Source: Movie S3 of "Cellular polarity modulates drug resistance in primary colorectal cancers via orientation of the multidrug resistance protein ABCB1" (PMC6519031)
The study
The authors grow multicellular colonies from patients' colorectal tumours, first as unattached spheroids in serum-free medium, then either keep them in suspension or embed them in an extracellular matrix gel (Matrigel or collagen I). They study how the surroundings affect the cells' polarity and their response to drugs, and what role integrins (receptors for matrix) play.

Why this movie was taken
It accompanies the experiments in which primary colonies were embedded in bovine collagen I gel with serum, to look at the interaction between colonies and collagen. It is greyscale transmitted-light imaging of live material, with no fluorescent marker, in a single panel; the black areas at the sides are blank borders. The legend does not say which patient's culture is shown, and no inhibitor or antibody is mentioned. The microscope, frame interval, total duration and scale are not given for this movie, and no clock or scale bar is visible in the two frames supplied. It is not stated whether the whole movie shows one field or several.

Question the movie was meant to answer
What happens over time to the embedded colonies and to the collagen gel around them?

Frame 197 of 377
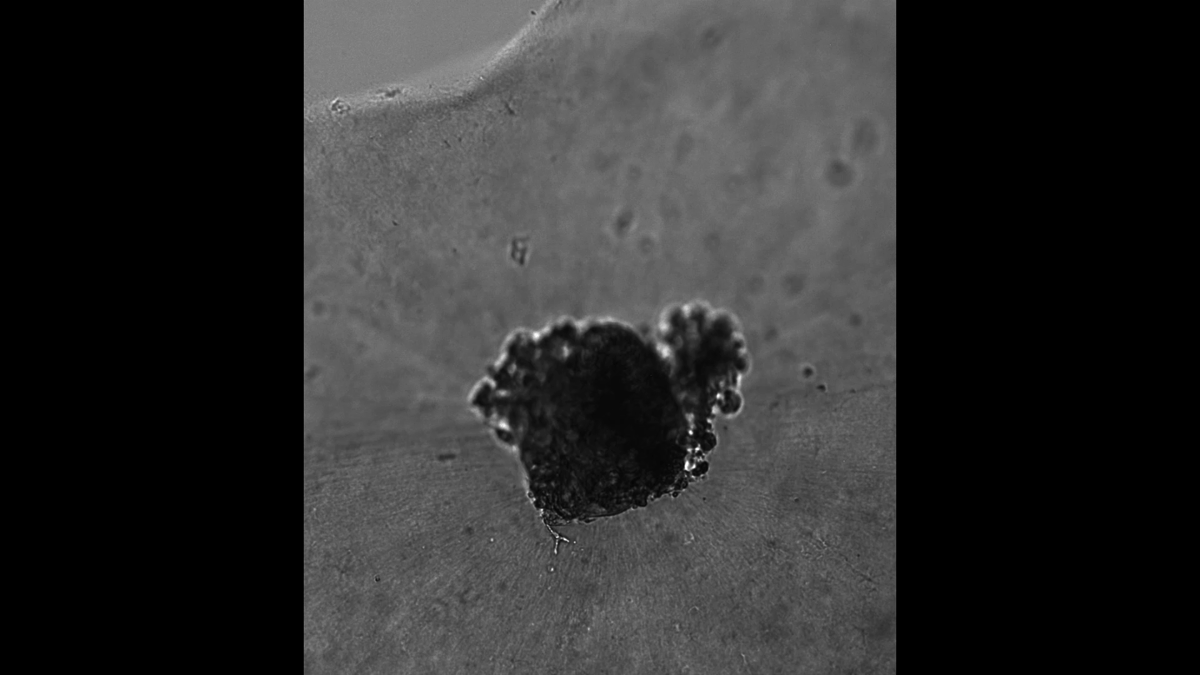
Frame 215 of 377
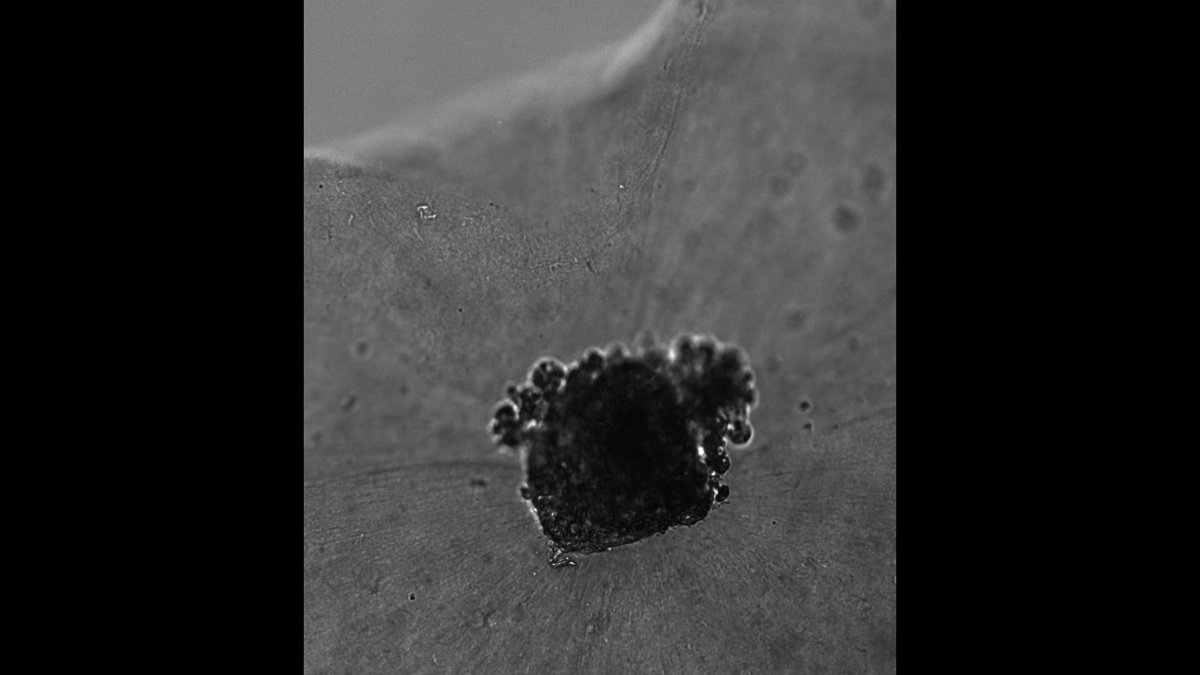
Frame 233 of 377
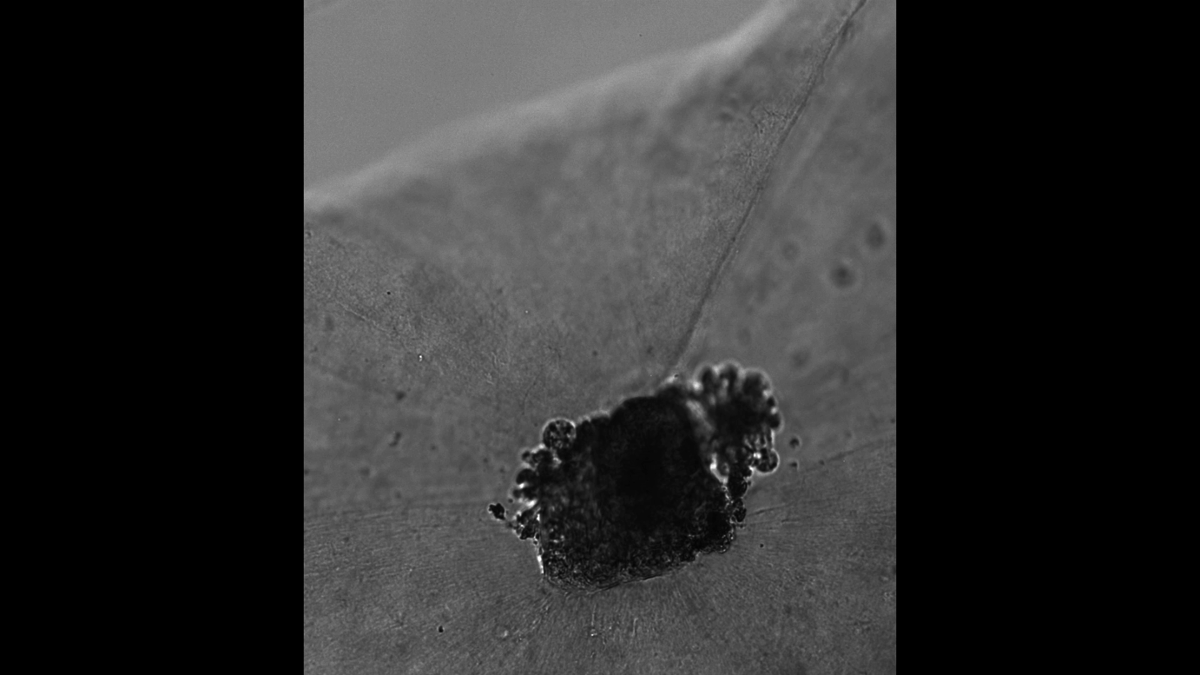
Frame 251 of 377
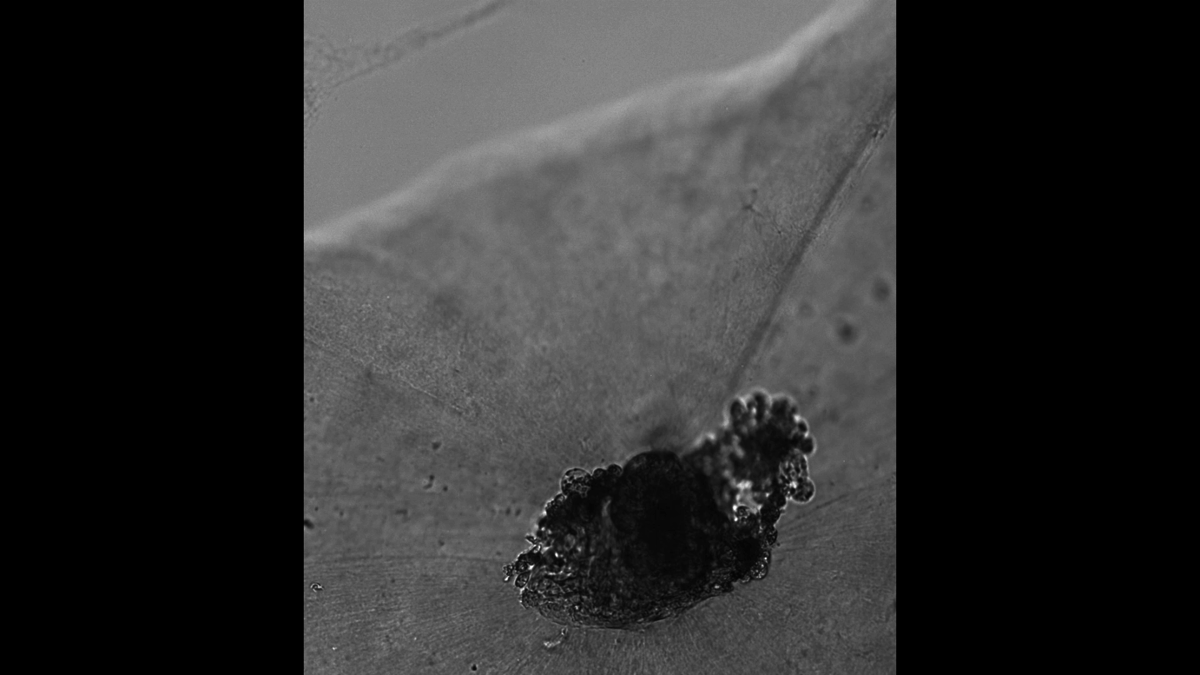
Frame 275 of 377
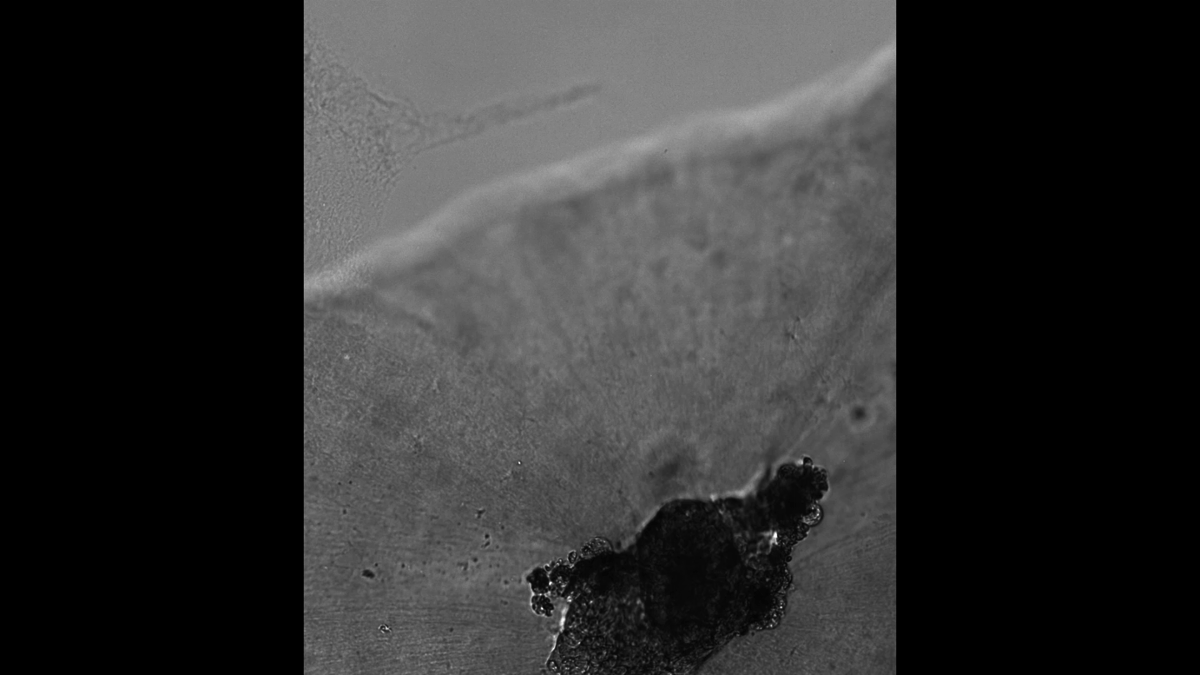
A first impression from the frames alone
Gel-wide retraction of a free collagen edge around an epithelial tumour colony. What looks like the gel's free border enters the field and retracts toward the colony for about half the movie. Upper-gel markers often travel farther than the colony sinks, so part of this is true compaction, not carriage alone. Macroscopic gel contraction is best known from fibroblasts and other mesenchymal cells. Here the only large mass of cells in view is a cohesive carcinoma colony that shows no sustained strands while its lower side is visible. Such a colony may be able to detach and haul collagen over several colony diameters. Other colonies outside the field may share the load, so attributing the force to this one is inference.

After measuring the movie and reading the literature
Tumour colonies shrink their collagen gel, as published
In one gel a free border sweeps across the view toward a tumour colony, as the paper's own report of gel shrinkage predicts, but the gel behind the colony stops closing in on it about when the border is fully in view, so whether this colony hauls the border is untested.

The tests that would decide who moves this gel's edge cannot be run here: gels with one colony, a cut between colony and edge, a fixed mark, and a view of the whole disc. The evidence is one movie of one colony in one gel, about 63 distinct images.

What is seen is clear enough. A free border enters around frame 180 and advances about 10 pixels per step. Before frame 216 the gel between the border side and the colony closes on the colony in 33 of 37 steps. From 216 to 360 it closes in only 4 of 20. In frames 240-324 the closing rate is near zero, so the fair statement is that gel and colony then travel together, not that they separate. The first reader's 'upper markers travel farther' is therefore true early and not late; lower gel keeps pace or leads from about frame 227.

Several results count against a stronger reading. I first took the lengthening of gel between edge and colony (12 of 14 steps in 240-324; 20 of 20 in the narrower strip) as a sign that the colony is towed. A colony pulling on its surroundings would stretch that gel too, so the sign does not decide. Most gel still moves inward relative to the colony in 16 of 20 late steps. The growing edge-to-colony gap partly reflects colony reshaping and clipping. The last epoch's strain is not different from zero and is smaller than the method's bias. The sheet outside the edge rotates and cannot serve as a fixed mark, so drift or floating may add to the late motion.

The main finding is in the paper. Three of four primary cultures shrank collagen gels, with this movie as the example and fibrils pulled toward the colony. Figure 4 plots gel shrinkage: none without cells, none with beta1 block, little with alpha2beta1 block. Its photographs show dozens of colonies in shrunken, off-centre discs. Figures 5, 6 and S6 show collagen-grown colonies but measure no contraction. The nearest independent paper opened maps long-range collagen pulling by breast and glioma spheroids. Another finds cytochalasin D blocks cancer-cell gel contraction, unlike cytochalasin B here, so the mechanism is unsettled.

Best account: colonies together contract a freed gel, this one taking part (about 85%). That the late motion is driven from outside the field is inference (about 55%). What is left as new is a change in relative motion in one gel, without scale, clock or replicate, and of low interest.

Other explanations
1. This colony alone hauls the edge in (about 10%). For: closing in 33 of 37 steps before frame 216; inward side gel and positive normal strain later. Against: no closing in 16 of 20 steps from 216; the paper's gels hold dozens of colonies.
2. Drift of stage or field only (about 3% as whole account; about 50% as part of the late motion). For: the whole field moves, 14 px in the first step. Against: parallel strain negative in 62 of 62 steps, and different parts move differently.
3. Cell-free shrinkage (about 2%). Against: no-cell gels did not shrink in the paper. Not testable in this movie.
4. Release of stored tension after the gel leaves the wall (about 35% as a contributor). For: the border appears suddenly and its rim folds. Against: steady motion over about 30 images. Not testable without a cut.
5. Hidden fibroblasts (about 10% as a contributor). No cell-type marker in the movie. Against: colonies derive from serum-free suspension culture and show epithelial staining. No stromal control was found in the passages read.
6. Folding or tilt of a thick gel altering in-plane measures (about 30% as a contributor to the late strain). For: crease and two focal layers at the edge.

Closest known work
PMC6519031 (opened; source): same movie and same claim, with whole-gel measurement, a cell-free control and integrin blocks. Left over: displacement measurement around one colony, in 1 gel.
PMC7192581 (opened, passages): nearest independent work. Spheroids and Luminal B breast tumoroids pull collagen over long range, mapped by image velocimetry; over 50% strain near the spheroid for primary breast cancer cells. Same: centripetal pull by a tumour colony, which covers the early phase here. Differs: breast and glioblastoma; no retracting free edge in the passages read.
PMC3817105 (opened, passages): cancer cells contract collagen gels; cytochalasin D maximally and blebbistatin partially inhibit. Differs in cells and format, and in its actin result from the source paper.
PMC10585335 (abstract only, not opened): stromal cells and spheroid contractility.
Refs 43 and 44 were not found in five searches.

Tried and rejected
My first argument, that lengthening between edge and colony shows the colony is towed: withdrawn, because a pulling colony gives the same sign. Mask-based gap as main evidence: withdrawn, since it disagrees with gel tracking in 203-215 and depends on colony shape. Outside sheet as a fixed reference: rejected, because it rotates; matches before frame 329 were unreliable, and a check hit its 20 px search limit at 335-341. Brightest-pixel edge at x=450 and 540 before about frame 239: unreliable. Colony position after about frame 263 is clipped, and only 2 steps after 324 passed the new test.

